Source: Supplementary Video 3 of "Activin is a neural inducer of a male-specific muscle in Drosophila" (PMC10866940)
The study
The authors use live imaging and genetic manipulation in Drosophila pupae to study how a motoneuron and its target muscle affect each other during development. The muscle is the muscle of Lawrence (MOL), a dorsal longitudinal muscle found in abdominal segment 5 of adult males; the neuron innervating it is called the Mind motoneuron.

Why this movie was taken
It is the unmanipulated condition, for comparison with neural silencing. Magenta is mCherry driven by Mef2-LexA (myoblasts and muscles); green is membrane GFP driven by fru-GAL4 (fru-expressing neurons, including the Mind neuron). Other green cells are not identified. Larval muscles may also be in view, but are not labelled. Single-panel confocal time-lapse, one image every 10 min, 32 to 48 h after puparium formation (APF; range printed in the frames). A "MOL" arrow is added in some frames. In the matching figure the midline is at the top; the movie's orientation is not stated. No scale bar.

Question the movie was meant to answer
How do the motoneuron axon and the muscle cells behave, and relate to each other, over this period?

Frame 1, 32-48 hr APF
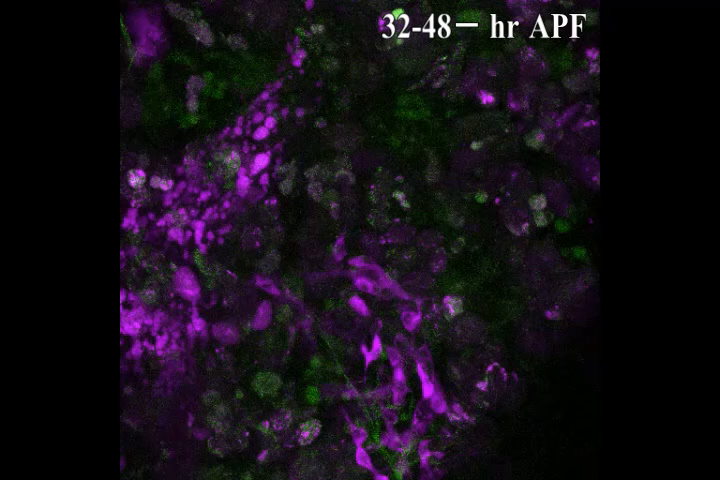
The muscle of Lawrence is built in the pupa from mononucleate myoblasts. In Drosophila generally, adult abdominal myoblasts migrate along motor nerves [PMC7190187], and fusion-competent cells then join founder cells to make multinucleate fibres. Earlier work showed that the large, male-specific form of this muscle depends on its motoneuron, which must be male and express fru, and that its size comes from recruiting more myoblasts than ordinary longitudinal muscles do [PMC8316392]. Neuron and muscle therefore have to find each other while both are still forming, and this unmanipulated pupa shows how that normally goes, as the reference for silencing the neuron.

At the start, the muscle does not yet exist as a recognisable fibre. Mef2-driven mCherry marks a loose stream of separate, spindle-shaped or branched cells, led by a broader one; most are probably migrating myoblasts, with gaps between them and only rough alignment. Thin fru-driven membrane GFP processes run among them, forking where the stream leaves the field into a short spray and one long strand that runs forward; these are probably motor axon branches, so nerve and myoblasts already appear intermingled. Contact cannot be judged at this resolution.

Two separate masses of mCherry-positive globules of uneven size look more like larval muscle breaking down than myoblasts, though one frame cannot prove it. Scattered round cells with weak signal in both channels may be phagocytes or fat body cells, perhaps autofluorescent.

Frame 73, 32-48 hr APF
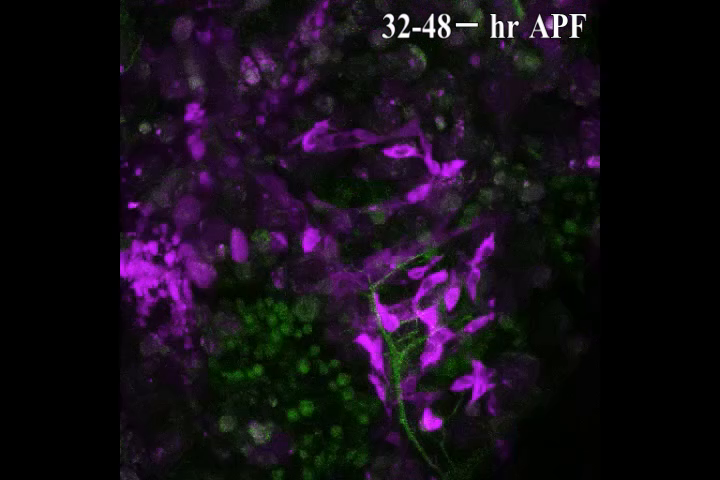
The motor axon is building a branched arbor inside the myoblast field, while the myoblasts spread ahead of and around it. The long GFP strand seen at the start thickened into the leading part of the trunk, and the short spray at its base grew into longer side branches; the foremost branch arose later, near the trunk's front end. All leave on the side where most mCherry-positive cells lie. A very fine strand has repeatedly run on past that end and is now barely detectable, so exploration ahead of the trunk probably continues.

Myoblasts remain ahead of the GFP-labelled branches, so these axons are probably not laying the leading cells' path. The broad cell that led the stream stretched, within about the first hour, into a long, dim, smooth mCherry band lying across the nerve's direction, and similar bands have since appeared behind it. These are probably nascent myotubes, but fusion is not resolved. Nearer the trunk, separate cells still flank the nerve and elongate roughly along its branches. Some of the apparent advance is tissue drift.

One mass of mCherry globules has faded from view and another persists. Larval muscle fragments are known to stay fluorescent for days [PMC4855724], so a focal change is likelier than clearance. The clustered round GFP-channel bodies beside the nerve are probably fat-body granules rather than neurons.

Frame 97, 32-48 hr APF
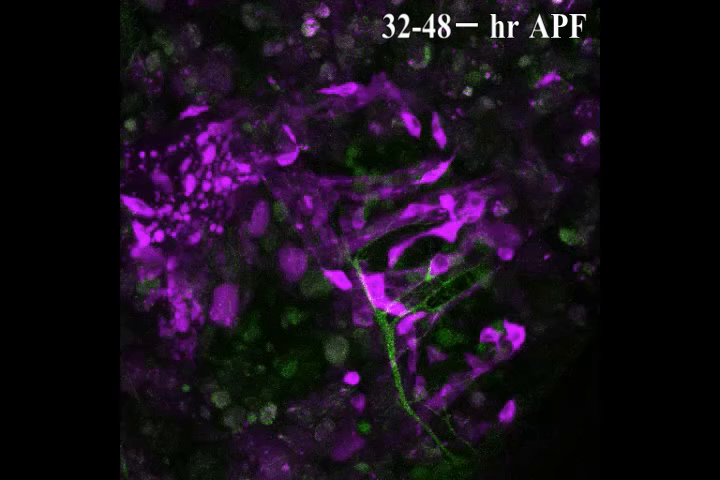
The motor arbor and the muscle-forming cells are now taking on the same orientation, as expected when an innervated fibre field is being laid out. The middle side branches have lengthened away from the trunk, and their tangle of short twigs has resolved into roughly parallel strands. The foremost branch has become much fainter yet reaches at least as far along its band, so it is probably thinning as it extends, though focus could contribute; a fine strand also runs forward from the trunk's tip again.

Bright myoblasts between the branches keep changing shape and neighbours, and several now stretch parallel to the branches. More dim, continuous mCherry bands lie alongside them, probably nascent myotubes; their increase, with fewer separate cells along the trunk's outer flank, fits recruitment and fusion, but I see no fusion event. Two GFP strands border a slender, mCherry-poor space. This could be a weakly expressing muscle precursor or simply a gap.

The globular mCherry debris is visible over a wider area again, so its recent fading was probably focal.

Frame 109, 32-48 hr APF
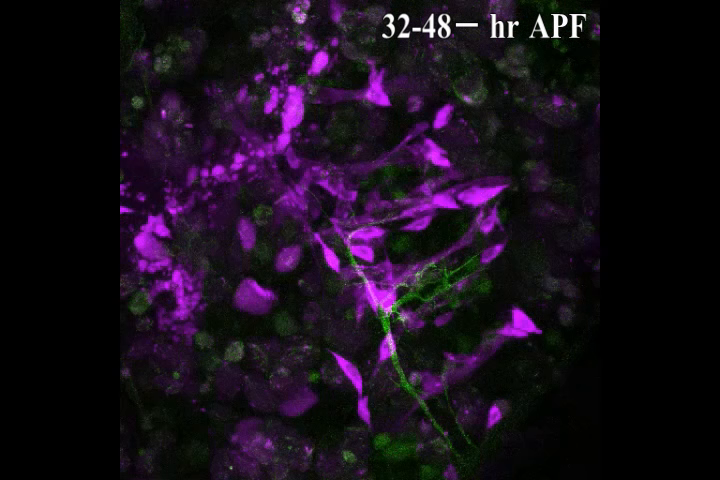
The motor axon is elaborating its terminals while the muscle field resolves into a comb of aligned precursors. In the middle of the arbor, the two parallel GFP strands first became cross-linked into a mesh, then bristled with fine twigs near the trunk. This looks like local branching over a target rather than further extension. The mesh now bridges the mCherry-poor space, making a weakly expressing or out-of-plane muscle precursor somewhat more likely than an empty gap, though still unproven.

Dim mCherry bands run outward on either side, several with bright, pointed cells at their far ends. These are probably nascent myotubes with myoblasts attached or about to fuse, but the pointed ends could instead belong to single migrating cells. The thin GFP strand along the foremost bands is brighter again, so its fading was temporary or focal.

Across the trunk, rounded myoblasts have given way to spindles, showing that motile cells remain. The debris is redistributed but covers about the same area, so there is no sign of clearance.

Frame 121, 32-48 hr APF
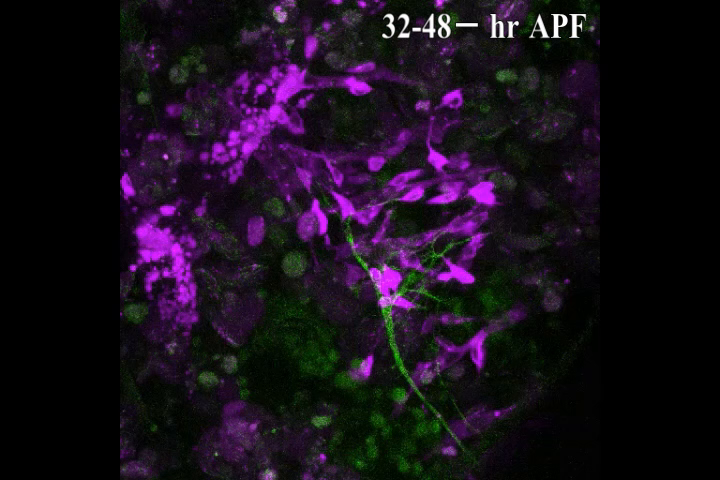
The motor axon is remodelling its middle arbor while myoblasts keep moving through the field. The GFP-labelled mesh first drew together into a thicker, twig-bearing branch, then spread into a more tree-like spray of fine processes. That rapid change suggests exploratory twigs extending and retracting over immature muscle, not yet fixed synaptic terminals, though the focal plane also shifted.

A bright, pointed myoblast now lies against the distal part of this spray. It may have come from the neighbouring rear band, whose bright tip cell has gone. Other myoblasts cluster where the spray leaves the trunk, so motile cells and nerve branches are concentrating together; attraction or attachment is not shown.

Along the foremost bands, bright cells briefly looked continuous but are again distinct spindles, so they are probably lined up on dim nascent myotubes rather than already fused.

The debris globules cover more area than 20 min ago, which clearance cannot explain; the visible amount is probably set largely by focus.

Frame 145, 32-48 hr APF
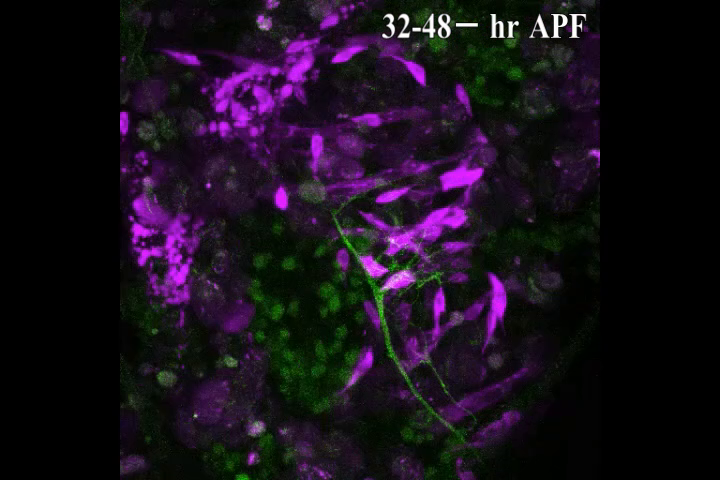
The nascent muscle fibres are becoming more continuous while unfused myoblasts still move between them and gather in the middle of the motor arbor. The foremost row of separate spindles has given way to a long, dim mCherry band, with a GFP-labelled branch along part of it and a bright cell near its far end. Bright cells there pressed into one irregular mass, then became distinct again, so close contact alone does not mean fusion. Loss of separate cells as the band strengthens is what fusion would produce, though migration could also explain it.

The middle arbor has drawn back from its longest outward reach into a shorter, twiggy spray, now filled with myoblasts. Axon terminals and muscle precursors are therefore still rearranging together, perhaps through mutual contact.

Behind them, smooth bands have become clearer beside a thin secondary GFP strand. The branched cell on one band apparently rounded, moved away and became a spindle lying across the fibre axis, so at least some of these associations are temporary.

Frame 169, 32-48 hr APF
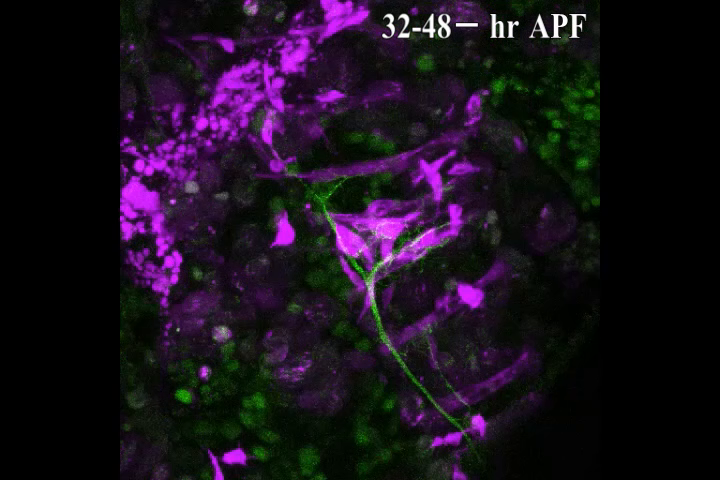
The motor arbor and its densest group of myoblasts are consolidating into one shared unit, which I guess is the forming MOL because nerve branches and muscle cells are concentrated there. The twiggy spray first sorted into two branches, one curling over the myoblast cluster and one running outward between cells. The outward branch is now a straighter bundle of fine strands along a row of elongated myoblasts, while other cells are packed against the trunk and branch point. Mutual adhesion or signalling could align axon and muscle this way, but overlap does not prove contact.

The foremost band has become a smooth, continuous fibre, probably a myotube. The branch beside it has shortened to a small fork near the trunk tip, so growth there may have been exploratory, though focus could hide its end.

Behind the arbor, a tailed myoblast settled on another band and became compact. It still stands out as a separate bright cell, so this may be docking before fusion. Debris globules remain abundant, arguing against substantial clearance.

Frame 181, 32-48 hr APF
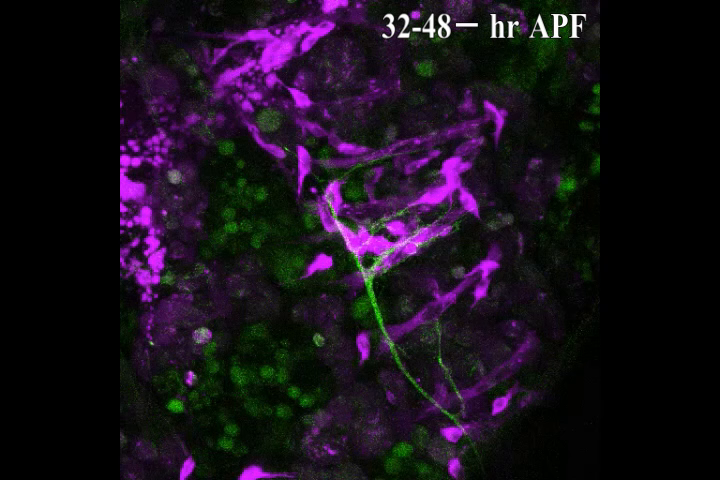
The motor axon is reaching along individual muscle precursors, so innervation is taking shape while the fibres are still recruiting cells. The small fork at the trunk tip has become a fine branch running along the foremost fibre, and a separate strand leads forward to myoblasts beyond the tip. Its earlier shortening was therefore temporary or focal, not abandonment. Following the fibre's surface would suit contact guidance, though contact is not resolved.

In the presumed MOL, the curled branch has opened outward, giving two roughly parallel GFP strands with myoblasts between and along them. More bright cells now gather at the strands' far ends, while others line the trunk. This looks like a muscle and its arbor lengthening together, but which leads is unclear.

On the band behind, the compact myoblast I suggested was docking slid to the far end and elongated, so it had not fused. It may instead be crawling along the fibre. Nearby, the secondary GFP strand persists, suggesting some stability there.

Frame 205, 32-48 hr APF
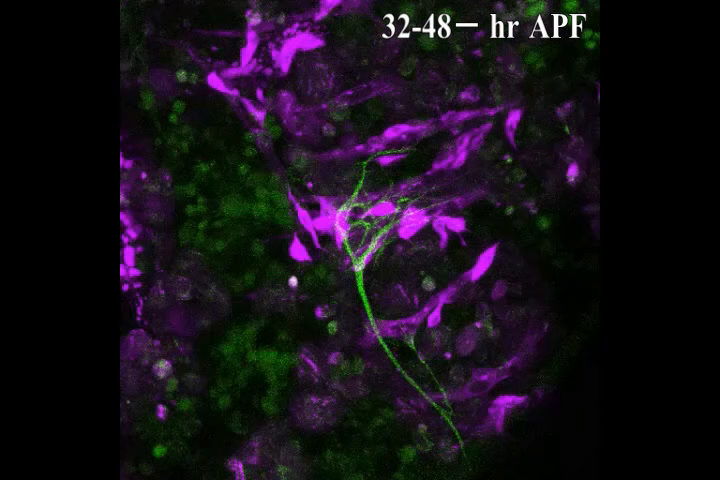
The motor axon is shifting from a few long strands to a bushy terminal arbor over the presumed MOL, as expected if it is sampling and branching across many muscle precursors. The two parallel GFP strands first spread into a fan whose branches followed elongated myoblasts, then reorganised into a shorter, looping network with fine twigs reaching outward. Those twigs share the axis of a broad, dim, streaky mCherry band, probably nascent myotubes of the target, though focal shifts affect how much of each is seen.

Myoblasts remain mobile. The far-end cluster has broken up, so that gathering was temporary, and bright cells now lie closer to the arbor. Others lined up on the trunk's opposite flank, then packed around its branch point, some extending thin processes; attraction to nerve is possible but untested.

The foremost branch persists, but bright spindles again lie along its fibre, suggesting continued recruitment rather than completed fusion. Behind the arbor, the secondary strand ends in a small flare at its band, perhaps a growth cone or early attachment.

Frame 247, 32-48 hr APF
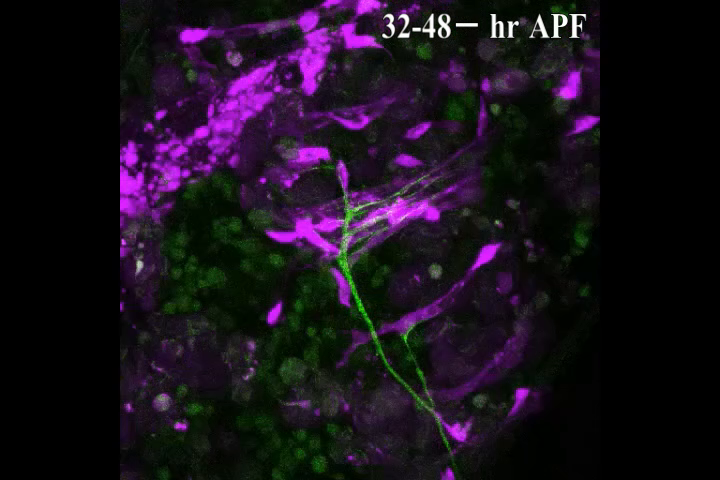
The presumed MOL is resolving into a bundle of aligned precursors, with the motor arbor reorganising to match. The looping GFP network opened into several straighter, roughly parallel branches that now run along streaky mCherry bands. Bright cells line these branches, and the bands also continue across the trunk. This suggests that muscle alignment and axon branching are reinforcing each other, although synapses cannot be resolved.

Spindle-shaped myoblasts lined up along a dim mCherry strand leading to the arbor's opposite flank, and others gathered at the branch point. That strand may be a supply route, but I cannot follow each cell to its end.

The foremost branch shortened to a small tip at its fibre, then sent a fine process to the opposite side, so targeting there is still exploratory. That fibre later faded as the debris mass abruptly returned, pointing to a focal shift rather than fibre loss.

Behind, the secondary strand still meets its band, now with a clearer forked end. The band is smoother and longer but keeps a bright tip cell, so early attachment looks more likely.

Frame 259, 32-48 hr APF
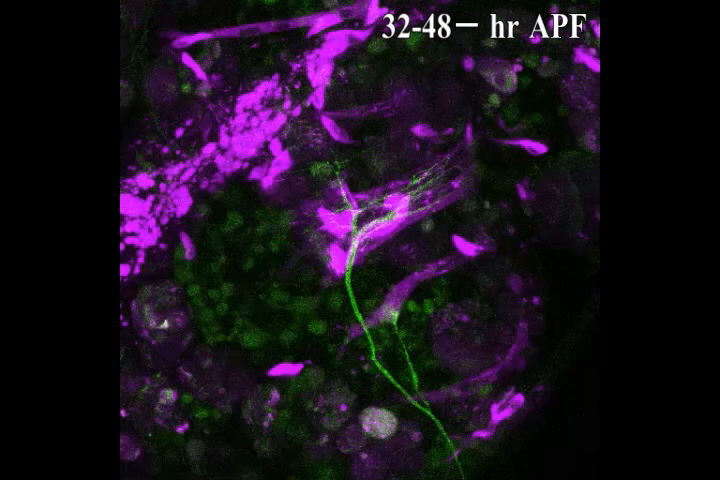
The presumed MOL is compacting into a recognisable muscle bundle, with myoblasts and motor branches converging on its base. Cells that had stretched away on the trunk's opposite flank pulled in, and the one lying along the trunk is no longer separate, so it probably crawled up the nerve into this dense cluster. The mCherry bands beyond are now broader and less separated, as cell addition or fusion would produce, though no fusion is resolved. GFP strands gather near the trunk, then fray into fine twigs along the bundle, so the arbor spans much of its visible length.

Not every myoblast converges: one drifted rearward away from the arbor, and another left the nerve near the rearmost band. The foremost process now ends in a small tuft, probably still exploring, after its neighbouring myoblast moved toward the debris.

Behind, the secondary strand keeps its contact while the band's tip cell stands apart, so that cell had not fused. Attachment there looks more stable than the cell's.

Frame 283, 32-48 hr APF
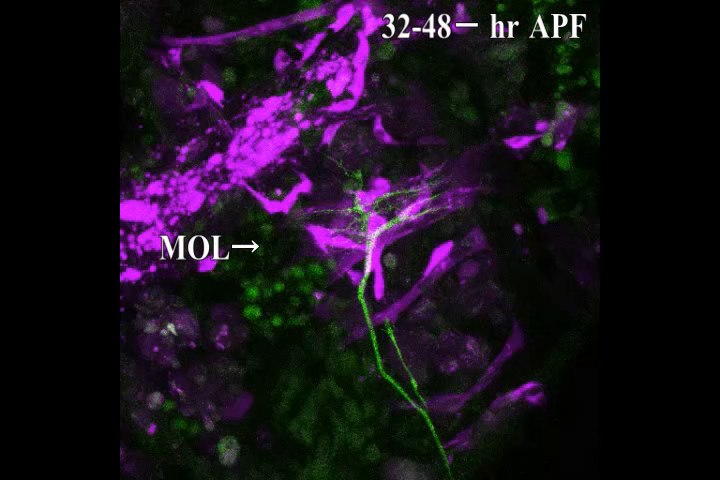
The motor axon is now spreading its terminals to both sides of the trunk, matching a muscle bundle that runs across the nerve. The added label points to this bundle, supporting my identification of it as the MOL. GFP branches still fan along its streaky mCherry bands, and fine strands now also follow faint bands on the opposite flank, so the arbor is probably tracking aligned precursors in both directions.

The foremost process is still exploring: its tuft extended a long, bent branch toward spindle cells at the debris edge, pulled back within a few time points, then put out a thin twig. Meeting those cells evidently did not stabilise it. They became branched, and one now stretches between debris and muscle; they look like motile myoblasts, though debris-derived material is not excluded.

At the bundle's base, a rounded myoblast elongated along the trunk and now appears tethered to the branch point, suggesting the nerve serves as a substrate. Behind, a bright cell lies against the rear band again, still unfused, while the secondary strand stays close to that band.

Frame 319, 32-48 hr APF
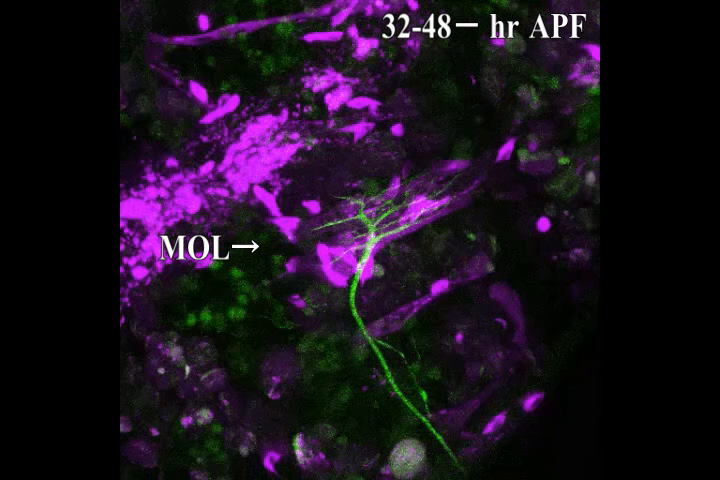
The motor axon is pruning exploratory growth and concentrating its terminals on the MOL. The foremost twig reaching toward the debris withdrew early and did not re-form. The remaining branches straightened from a tangled mesh into strands along the bundle, on both sides of the trunk. The bundle itself now has a smoother, better-defined edge, consistent with myotube growth and alignment, though fusion is still unresolved.

Recruitment continues but is reversible. The bent mCherry body between debris and muscle separated into spindles, so it was at least partly several myoblasts. Some joined a chain touching the muscle's end and GFP branch tips, but spindles later lay apart there again. At the base, a large myoblast slid toward the trunk, and cells now cup it, supporting nerve-associated gathering.

Behind, the secondary strand's forked tip shifted along the rear band to the point where the band's base crosses the trunk, and the strand thinned and dimmed, leaving a bright swelling. It has lost its foothold on the band's side, but its tip may touch the band's base, the trunk or both. The thinning could be early withdrawal or degeneration; loss of the muscle contact is not shown.

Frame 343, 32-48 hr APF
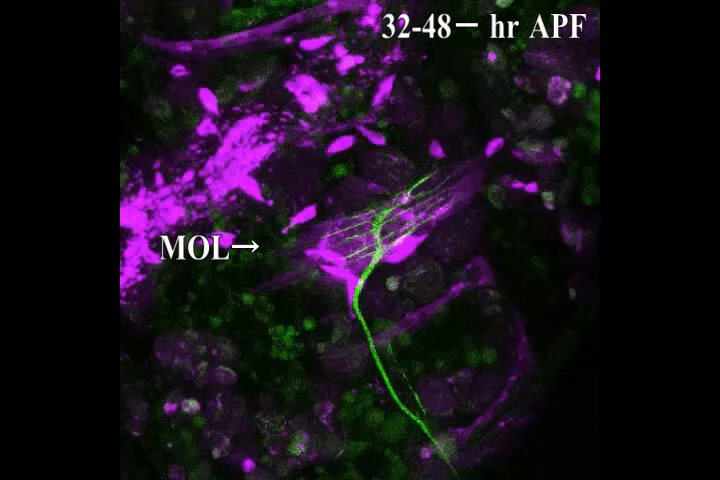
The motor axon is settling into the architecture of the MOL, with its trunk crossing the muscle and giving off fine, nearly parallel strands along the fibres on both flanks. The tangled front of the arbor first fell back into short twigs, then gave way to one straight branch along the muscle's front edge. The muscle itself has filled out into a broader, streaky mCherry sheet, as expected if precursors are becoming adjacent myotubes, and it probably channels axon growth along their surfaces.

Myoblasts cupping the nerve first packed tightly, then spread along the muscle's base on both sides of the trunk, one keeping a tail along the nerve. This suggests cells gather at the nerve entry point, then distribute along the fibres. At the debris-side end, two myoblasts linked up and touched the muscle, but a spindle there is again separate.

Behind, the rear band lost its bright cell and became smoother, consistent with fusion or departure. The secondary strand faded and its swelling shrank, making retraction or degeneration likelier than stable innervation.

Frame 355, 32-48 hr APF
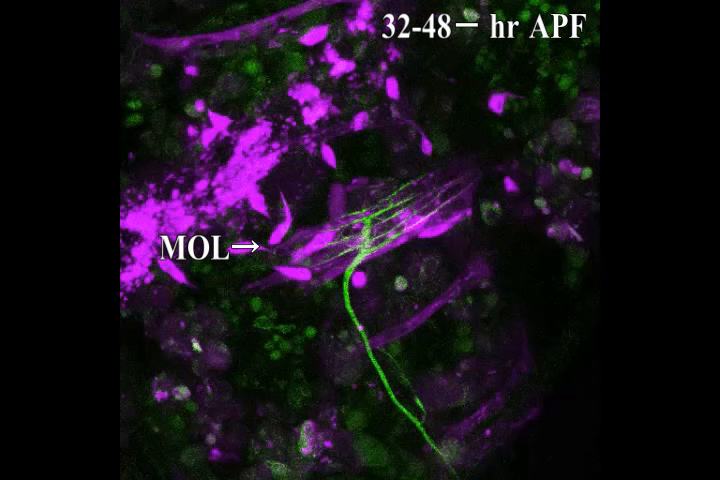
The motor axon is converting its entry point into a symmetrical T-shaped arbor, distributing terminals along MOL fibres on both sides of the nerve. The single straight branch on the muscle's front edge gave way to a short stem that splits near that edge, with longer, nearly parallel GFP strands following the mCherry streaks. Fibre surfaces are probably guiding them, so muscle order now seems to set the arbor's shape.

The myoblasts packed at the nerve entry spread out: the tailed cell left the trunk, leaving a small rounded cell beside it, while others lie stretched along fibres on both flanks. This supports gathering then dispersal, perhaps before fusion. Dimmer mCherry bodies at the front edge could be cells joining the muscle or lying out of focus.

Recruitment remains selective or reversible. At the debris-side end, a spindle curved against the muscle, then narrowed with a long process pointing away; the bright cell at the opposite tip moved off unfused. The secondary strand persists, so complete retraction is not supported.

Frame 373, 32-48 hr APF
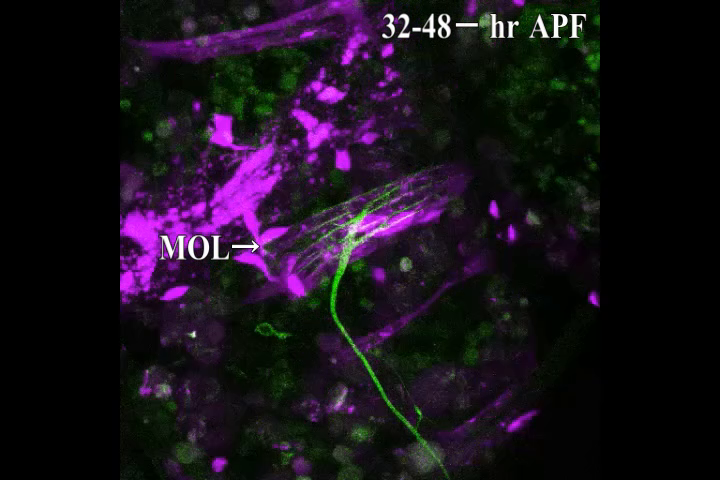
The Mind axon is extending its terminals along nearly the whole visible MOL while the muscle absorbs or loses its separate cells. The short front stem has merged into a broader branch point, and GFP strands now run almost parallel far along both flanks, with the debris-side strands gaining most. Growth along ordered myotube surfaces would give this pattern.

A bright myoblast inside the debris-side flank narrowed, then ceased to be distinct, and the dim bodies at the front edge disappeared early. Both fit fusion, but departure or a focal shift could explain either. On the other flank, bright cells still crowd the branch point, so recruitment is probably unfinished. The rounded cell by the nerve overlapped the trunk, then moved off the muscle's base as a compact, still separate body, so not every nerve contact leads to incorporation.

At the debris-side end, the curved spindle withdrew its long process and now meets other tailed myoblasts in a chain reaching the muscle tip. Behind, the secondary strand is reduced to a short spur with a very faint extension, again favouring retraction.

Beyond the muscle's base, a small GFP-outlined cell with one short process has become distinct. It is probably a peripheral neuron starting to express the reporter or coming into focus.

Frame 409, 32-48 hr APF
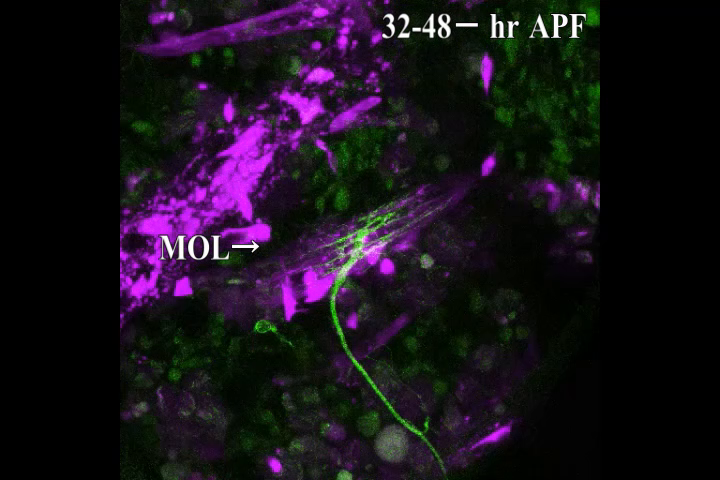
The MOL is taking up, or at least losing sight of, its inner myoblasts while new ones collect at its nerve entry point. The bright cells crowding the flank away from the debris narrowed and dimmed into the streaky mCherry sheet, leaving only small bright remnants by the branch point. Fusion would do this, since a cell's mCherry dilutes into a myotube, though departure or focus could contribute.

Separate myoblasts meanwhile came to lie on both sides of the trunk, packed against it, then settled along the muscle's base on the debris side. The chain at that end briefly joined this cluster, then broke, leaving a club-shaped cell off the muscle; end-to-nerve traffic is plausible, but I cannot trace each cell.

The arbor keeps its T shape, with fine twigs now densest near the branch point, suggesting local branching more than extension. A very thin strand still runs from the secondary spur toward the rear band, so my retraction reading remains unproven; the band's own fading may be focal.

